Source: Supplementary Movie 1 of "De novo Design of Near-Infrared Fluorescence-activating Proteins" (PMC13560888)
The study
The authors use computational protein design and organic synthesis to make small proteins intended to bind synthetic merocyanine dyes covalently through a lysine, so that the dye fluoresces at long wavelengths. MC7BP34 is their far-red design, made for the dye MeroCy7. They test it in purified form and in cultured cells.

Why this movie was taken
It is a live-cell test of MC7BP34 with pulse-chase dye labelling. Human U2OS cells express MC7BP34 fused to GFP and carrying a mitochondrial-targeting sequence. They were given 0.3 µM MeroCy7 for 10 min, then the dye was chased for 15 min before imaging. Three panels show the same field: left, MC7BP34 (far-red dye channel, red-orange to white scale); middle, GFP (cyan), reporting the fusion protein itself; right, merge. The caption does not explain the dashed white outline. Spinning disk confocal, single plane; 61 frames, printed clock 0 to 600 s (about 10 s apart, inferred). Scale bar 10 µm.

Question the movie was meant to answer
Where is the far-red signal relative to GFP in a living cell, and how do the two signals and the labelled structures behave over the recording?

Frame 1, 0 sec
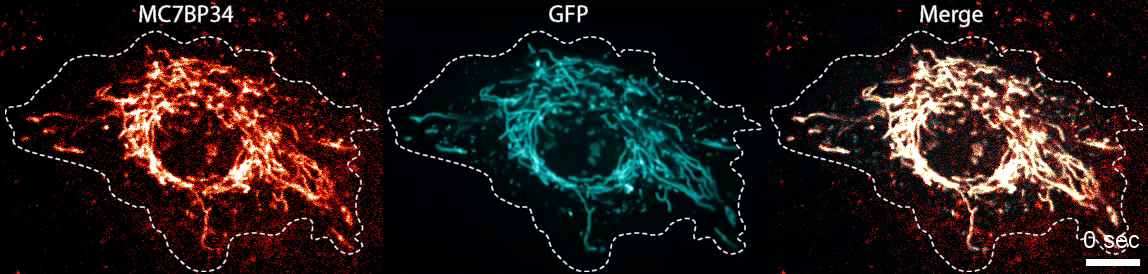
This U2OS cell carries MC7BP34-GFP in its mitochondria, delivered there by the targeting sequence, which probably takes it into the matrix. GFP reports where the protein is. The far-red signal should report where MeroCy7 has entered the cell, crossed the mitochondrial membranes and joined the designed pocket's lysine, a bond intended to make the dye fluoresce. The chase gives unbound dye time to leave, so the recording tests whether labelling is specific and lasting. Mitochondria in living cells normally travel along microtubules, fuse and divide, so both signals should move together if the dye stays on its protein.

At the start, the protein is already labelled: far-red and GFP trace the same network, dense around the dark nucleus, with long tubules reaching into the cell's extensions. The mostly elongated tubules argue against widespread fragmentation, so the network looks healthy by shape, though shape does not measure respiration. Faint patches within the nuclear area carry both signals, so they contain protein as well as dye: either mitochondria above or below the nucleus, or some mistargeted fusion, perhaps in nucleoli. The match is not perfect. Far-red specks and a weak haze beyond the outline have no GFP, which suggests some residual or nonspecific dye, or autofluorescence, with detector noise contributing. Some small GFP puncta near the periphery have little obvious far-red counterpart, possibly protein that is less labelled or simply too dim to detect.

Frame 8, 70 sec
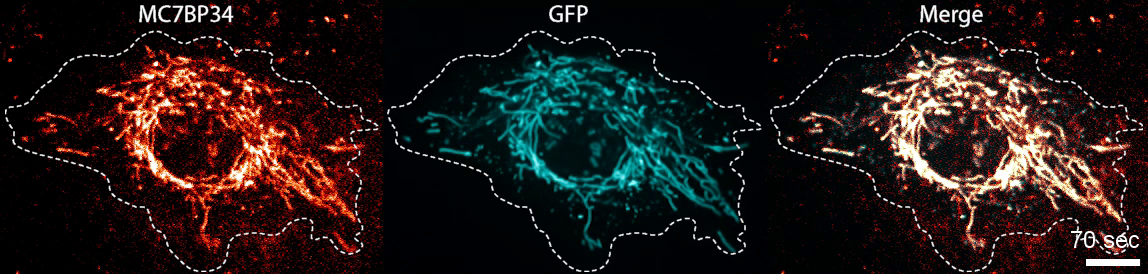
The mitochondria are rearranging while keeping most of their label: over 70 seconds tubules shift, bend and separate, and in both channels the remodelled network still matches. Tubules in the extension nearest the scale bar spread into a more open mesh. In the opposite extension the outer tip of the long tubule parts from the rest by about 40 seconds, leaving shorter, curved pieces. Motor-driven pulling along microtubules probably drives much of this. The parting could be division, but a tubule dipping out of the single optical plane could also look broken. The dense ring around the nucleus largely holds its place.

Far-red follows GFP into the new positions, so the dye probably stays with its protein, as a lysine bond would predict. Co-movement alone cannot prove that bond, since dye retained in mitochondria would travel too. The dye signal is already fading: mitochondrial far-red falls by about a tenth while GFP barely changes. That points to loss of dye fluorescence, by bleaching or departure from the pocket, more than to loss of protein or focus.

The nuclear-area patches barely move in either channel.

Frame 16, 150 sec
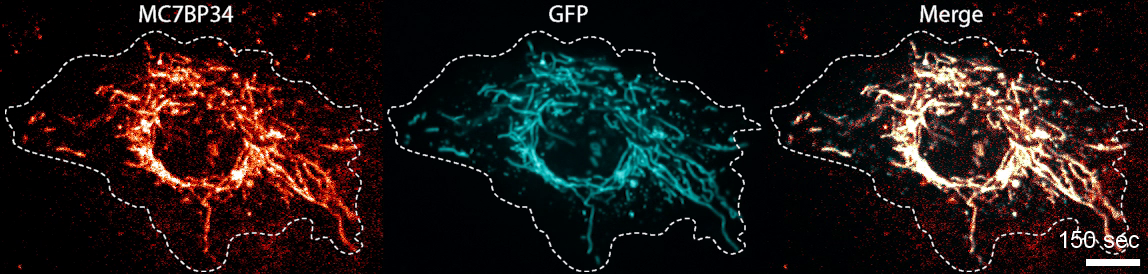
The mitochondrial network keeps remodelling, mostly by bending and sliding of individual tubules while the perinuclear ring holds, and at the end two mitochondria join. In the extension nearest the scale bar, tubules draw into more parallel strands. A separate mitochondrion at the extension's tip faces the end of one strand across a gap until 140 seconds; at 150 seconds the gap is filled and the two form one continuous tubule. End-to-end fusion is the likely reading, though one frame cannot yet exclude overlap.

The tubule below the nucleus loses its hooked end within about 30 seconds, then remains a straighter strand pointing toward the cell margin, as expected if a motor pulls its tip along a microtubule; in other mammalian cells the kinesin KIF5B drives such tubule extension (PMC7478960). At the nucleus's edge, another tubule curls into a small loop. Short pieces persist in the opposite extension, with no clear spread of fragmentation.

Far-red and GFP trace these new shapes together, so labelled dye is still retained well after the pulse, although far-red slips by a further few percent while GFP holds. Some faint nuclear-area signal is thread-like, so it may be out-of-focus mitochondria above or below the nucleus; the compact patch that hardly moves could still be mistargeted protein.

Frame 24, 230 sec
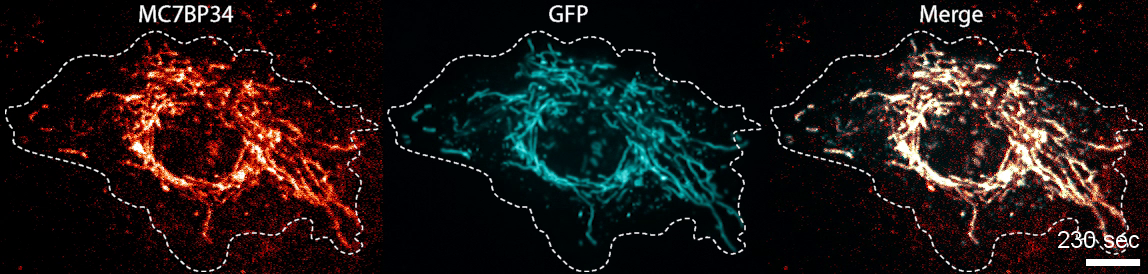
The mitochondrial network now mostly reshapes locally, and one long outward extension reverses. The tubule pointing from below the nucleus toward the cell margin pulls back by roughly 2 µm, nearly all between about 180 and 210 seconds (some 0.06 µm per second), and ends shorter and slightly curved. Its tip probably lost its outward pull, through motor switching, dynein-driven return or elastic recoil, although a tip tilting out of the plane would also look shorter. Just outside the perinuclear ring, a compact far-red spot appears by 180 seconds and then stays. It could be a fragment released by division or a tubule seen end-on, since no separation is resolved.

The extension nearest the scale bar keeps its parallel strands, consistent with microtubule tracks. The strand newly joined to the tip mitochondrion stays continuous throughout and bends as one tubule, which favours true fusion over a passing overlap. Far-red still follows GFP through the retraction. Mitochondrial far-red drops by about another tenth while GFP changes by only a couple of percent, so focus explains little of it; bleaching is the simplest cause. Dye is not seen spreading into the cytosol, but a dye that lights up only in its pocket would be dark after leaving. The compact nuclear patch still hardly moves, so it remains unexplained.

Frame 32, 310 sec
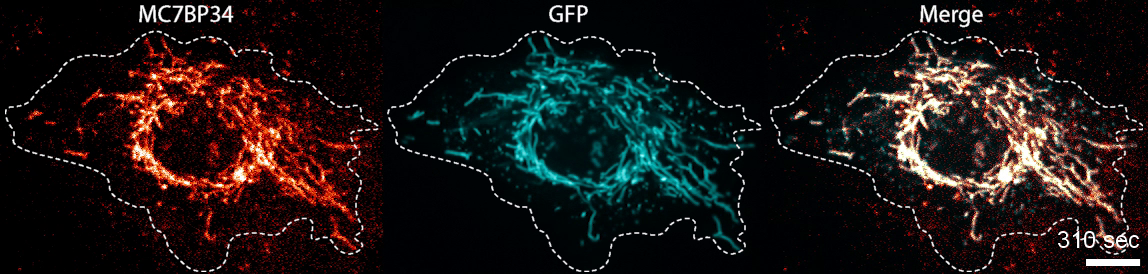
The mitochondria rearrange most in the extension nearest the scale bar, and there a recently joined tubule comes apart. Its link to the network thins at 250 to 260 seconds and is gone by 270, after which the freed end folds back and the tip mitochondrion is separate again. Having been joined for about 100 seconds, it looks like fusion followed by fission, a paired sequence common in HeLa cells (PMC3359327), although no content mixing is measured here.

Where that extension meets the perinuclear ring, a thick bundle holds until about 280 seconds, then loosens into an open mesh, while a neighbouring cluster briefly opens into a loop and closes again. Just below, a compact knot persists, probably where tubules crowd or overlap. Sliding along crossing microtubules could explain this. Thin tubules also project outward from the ring nearby.

The tubule below the nucleus almost stops retracting and regains a hooked tip, so its end remains mobile, perhaps between bouts of motor pulling.

Far-red follows GFP through the larger changes but keeps declining, by another 7% or so across the network while GFP is level, so progressive bleaching remains the leading explanation. Small peripheral GFP puncta still have little far-red counterpart, so unequal labelling or low far-red sensitivity remains possible. The nuclear patch stays put.

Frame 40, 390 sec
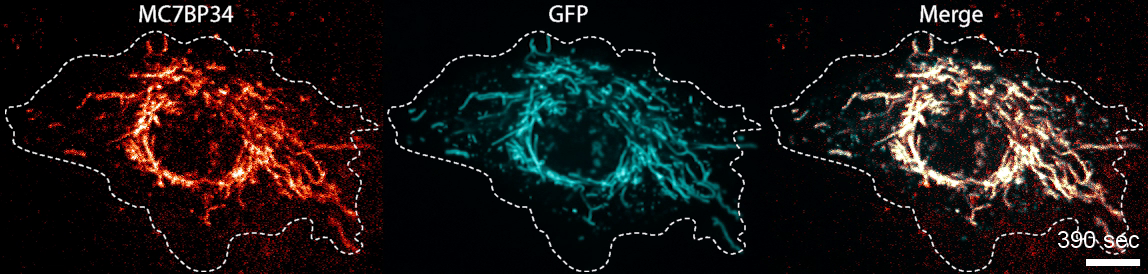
The mitochondria keep extending, bending and retracting at the network's edges while the ring around the nucleus stays put. The tubule below the nucleus, which had regained its hook, pulls back again by nearly 3 µm to a short strand, held to the ring by a thin tether. As it shortens, it grows a side arm from about 350 seconds, which by 390 points at another tubule emerging from the ring. This second retraction supports alternating outward and inward pulls, probably kinesin and dynein; in reconstituted transport their shared adaptor avoids a direct tug-of-war (PMC10011603). Tilt out of the plane remains possible.

Near the opposite margin, two prongs become a U by about 350 seconds because a thin tubule bridges their inner ends; their outer tips stay apart at the cell edge. Fusion could make the bridge, or it may only overlap.

In the extension nearest the scale bar, strands separate into wavier tubules and one curls into a hook. A nearby straight tubule, already at the drawn outline, lengthens slightly further beyond it, so the outline is only an approximate cell edge. Another tubule projects from the far side of the ring, as expected for microtubule-guided movement.

Far-red follows GFP into each new shape while slowly dimming, so the remaining dye still behaves as mitochondrially retained. The knot beside the nucleus persists, and the nuclear patch stays fixed.

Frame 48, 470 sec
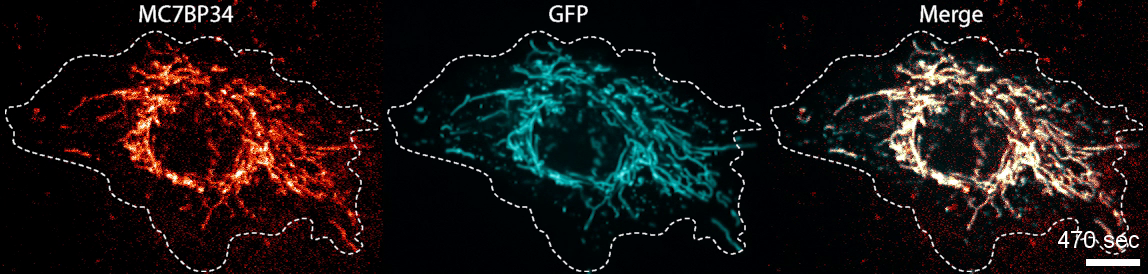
The mitochondria below the nucleus are rewired. The short strand's side arm meets a tubule coming out of the ring at about 400 to 410 seconds, and the pair becomes a bright, continuous three-way junction that is still joined at 470. Fusion probably makes it, since the branches then bend together, although one plane cannot prove merged membranes; motor-driven tubules that extend and fuse build peripheral network in other cells (PMC7478960). The strand's outer end then regains about 1 µm of reach, and further branches grow beside it, which supports a shifting balance of motor pulls along microtubules. The adjoining arc of the perinuclear ring becomes thinner in far-red, perhaps because tubules are drawn out of it or leave the focal plane.

In the extension opposite the scale bar, a tubule lengthens outward and a small mitochondrion near the tip curls up. At the upper margin the U opens as one prong bends away from the bridge, while the thin bridge itself remains.

The nuclear patch is not fixed; by 460 seconds it draws out into a slanting thread in far-red, with matching faint GFP, favouring a mitochondrion passing over or under the nucleus rather than mistargeted protein.

Far-red still follows GFP through these extensions, dimming by a further 8% or so while GFP stays nearly level.

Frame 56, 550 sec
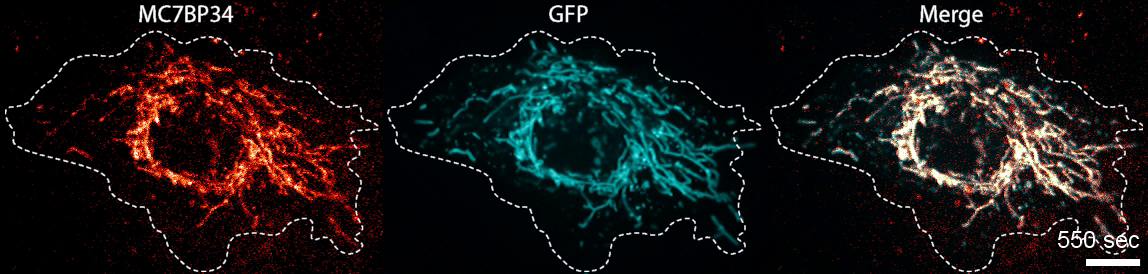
The perinuclear ring is itself being rearranged, although it keeps its overall shape. The arc nearest the branches below the nucleus, which had thinned, is bridged by fine strands by about 500 seconds. That quick recovery favours tubules sliding or moving in and out of focus over lasting loss of mitochondria there. On the ring's opposite side, a crowded cluster opens into roughly parallel strands, and a thin tubule projects outward along the line of the ring at about 510 seconds, as microtubule-guided pulling could produce.

The joined branches below the nucleus remain extended and keep their three-way junction, swinging into a slanting, forked tubule. The thin bridge near the upper margin breaks up at about 480 to 500 seconds, so that connection was temporary. The straight tubule beyond the drawn outline holds its reach in GFP, its tip hardly moving; its faint far-red end merely becomes harder to see. In the opposite extension, an isolated mitochondrion hooks one end and begins to straighten again, and short pieces shift without widespread fragmentation.

Far-red follows GFP throughout, losing close to another tenth while GFP is steady. No release into the cytosol is visible, though released dye might not fluoresce. The faint nuclear thread persists but fluctuates, as expected for an out-of-focus mitochondrion.

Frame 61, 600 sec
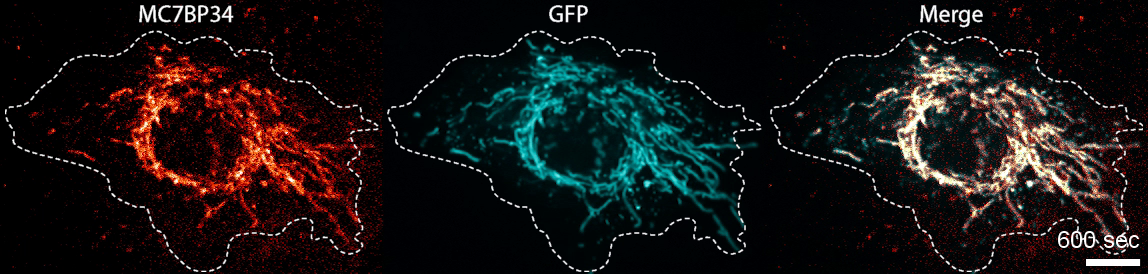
The mitochondria keep reshaping until the recording ends, while the perinuclear ring retains its overall form. In the extension nearest the scale bar, two tubules grow outward from the mesh: one runs toward the separate tip mitochondrion and nearly meets its end by 600 seconds, the other lines up with a short piece along the margin. Outward pulling along microtubules is the likely cause, and it brings ends together where fusion could follow, though no join is seen. The branches below the nucleus stay extended, so this outward reach has lasted about three minutes. Their three-way junction persists, but the arm that had joined the ring's second tubule now appears to end close to it, so that link has weakened or tilted out of plane. Near their base, a compact spot brightens by 600 seconds, strongest in GFP with some far-red; it may be a rounded mitochondrion or a tubule seen end-on, and no division is resolved.

Far-red still marks the same network as GFP, but at only about 60% of its starting brightness, while GFP is almost unchanged. The labelling pattern is durable, but its signal is not constant. The decline also occurs in far-red haze outside the cell, which favours bleaching, yet slow departure of dye would look similar if free dye is dark. The lysine bond therefore fits but is not proved. Weak far-red in some peripheral GFP-positive pieces still leaves uneven labelling or limited sensitivity possible. The elongated tubules show no widespread fragmentation, though respiration remains untested.

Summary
This U2OS cell makes MC7BP34-GFP with a mitochondrial-targeting sequence, so GFP reports the protein. Far-red reports MeroCy7 that fluoresces, by design through a lysine bond in the pocket. At 0 s both signals already trace a largely tubular network ringing the nucleus and reaching into the extensions. The ring persists while the outer tubules remodel, probably through motor pulling along microtubules. The tubule below the nucleus straightens toward the margin by 150 s, pulls back about 2 µm by 210 s, is hooked again at 310 s and short at 390 s. It then links through a side arm to another tubule from the ring at about 410 s, forming a three-way junction that remains at 600 s. In the extension nearest the scale bar, a tip mitochondrion joins the network at 150 s and separates by 270 s, as in fusion followed by fission. Far-red follows GFP through all of this but dims steadily, to about 60% of its starting brightness, while GFP stays within a few percent.

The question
The movie answers clearly for location: far-red overlaps GFP along nearly all major tubules from 0 to 600 s. It also answers clearly for behaviour: the structures bend, extend, retract, join and part while carrying both signals. The dye signal is retained in place but not constant. Steady GFP and sharpness make focus drift or protein loss poor explanations. Bright and dim structures fade by similar fractions and so does far-red haze outside the cell, which favours bleaching or weakening excitation. Dye loss is not excluded: a related lysine-binding dye is essentially nonfluorescent when free in buffer (PMC11334107), so if MeroCy7 behaves alike, released dye would not be seen in the cytosol. Specificity is answered only partly. Some peripheral GFP puncta have little far-red, and far-red specks and haze lie outside the outline without GFP. One cell, without a dye-only or lysine-mutant control, cannot show that the dye is covalently bound. Mitochondrial health is supported only by shape, since there is no widespread fragmentation.

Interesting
First, far-red relative to GFP is uneven. Most small GFP puncta carry less far-red than tubules of equal GFP brightness, and a minority carry next to none. They may be small mitochondria that take up less dye, protein outside mitochondria, or objects near the far-red detection limit. The outlying pieces in the extension opposite the scale bar also fade more than the ring. An independent mitochondrial marker, ratio imaging, a dye-dose series and a recording at lower far-red exposure would separate labelling from bleaching.

Second, tubule growth repeatedly brings ends together. The tip mitochondrion stays joined for about 100 s, and the junction below the nucleus forms where a side arm meets a second tubule. Fusion and fission are well supported by shape but not proved; motor pulling is a guess here, though KIF5B-driven tubules that extend, retract and fuse are known from other cells (PMC7478960). Photoactivating a matrix marker on one side would test content mixing, and acute motor inhibition with labelled microtubules would test the pull.

Third, faint patches and threads cross the nuclear area with both signals throughout, and far-red is no stronger relative to GFP than in the network. Mitochondria above or below the nucleus are likely, but mistargeted protein is not excluded. Z-stacks with a nuclear-envelope marker would distinguish these, and dye on untransfected cells would show what the haze outside the outline is.

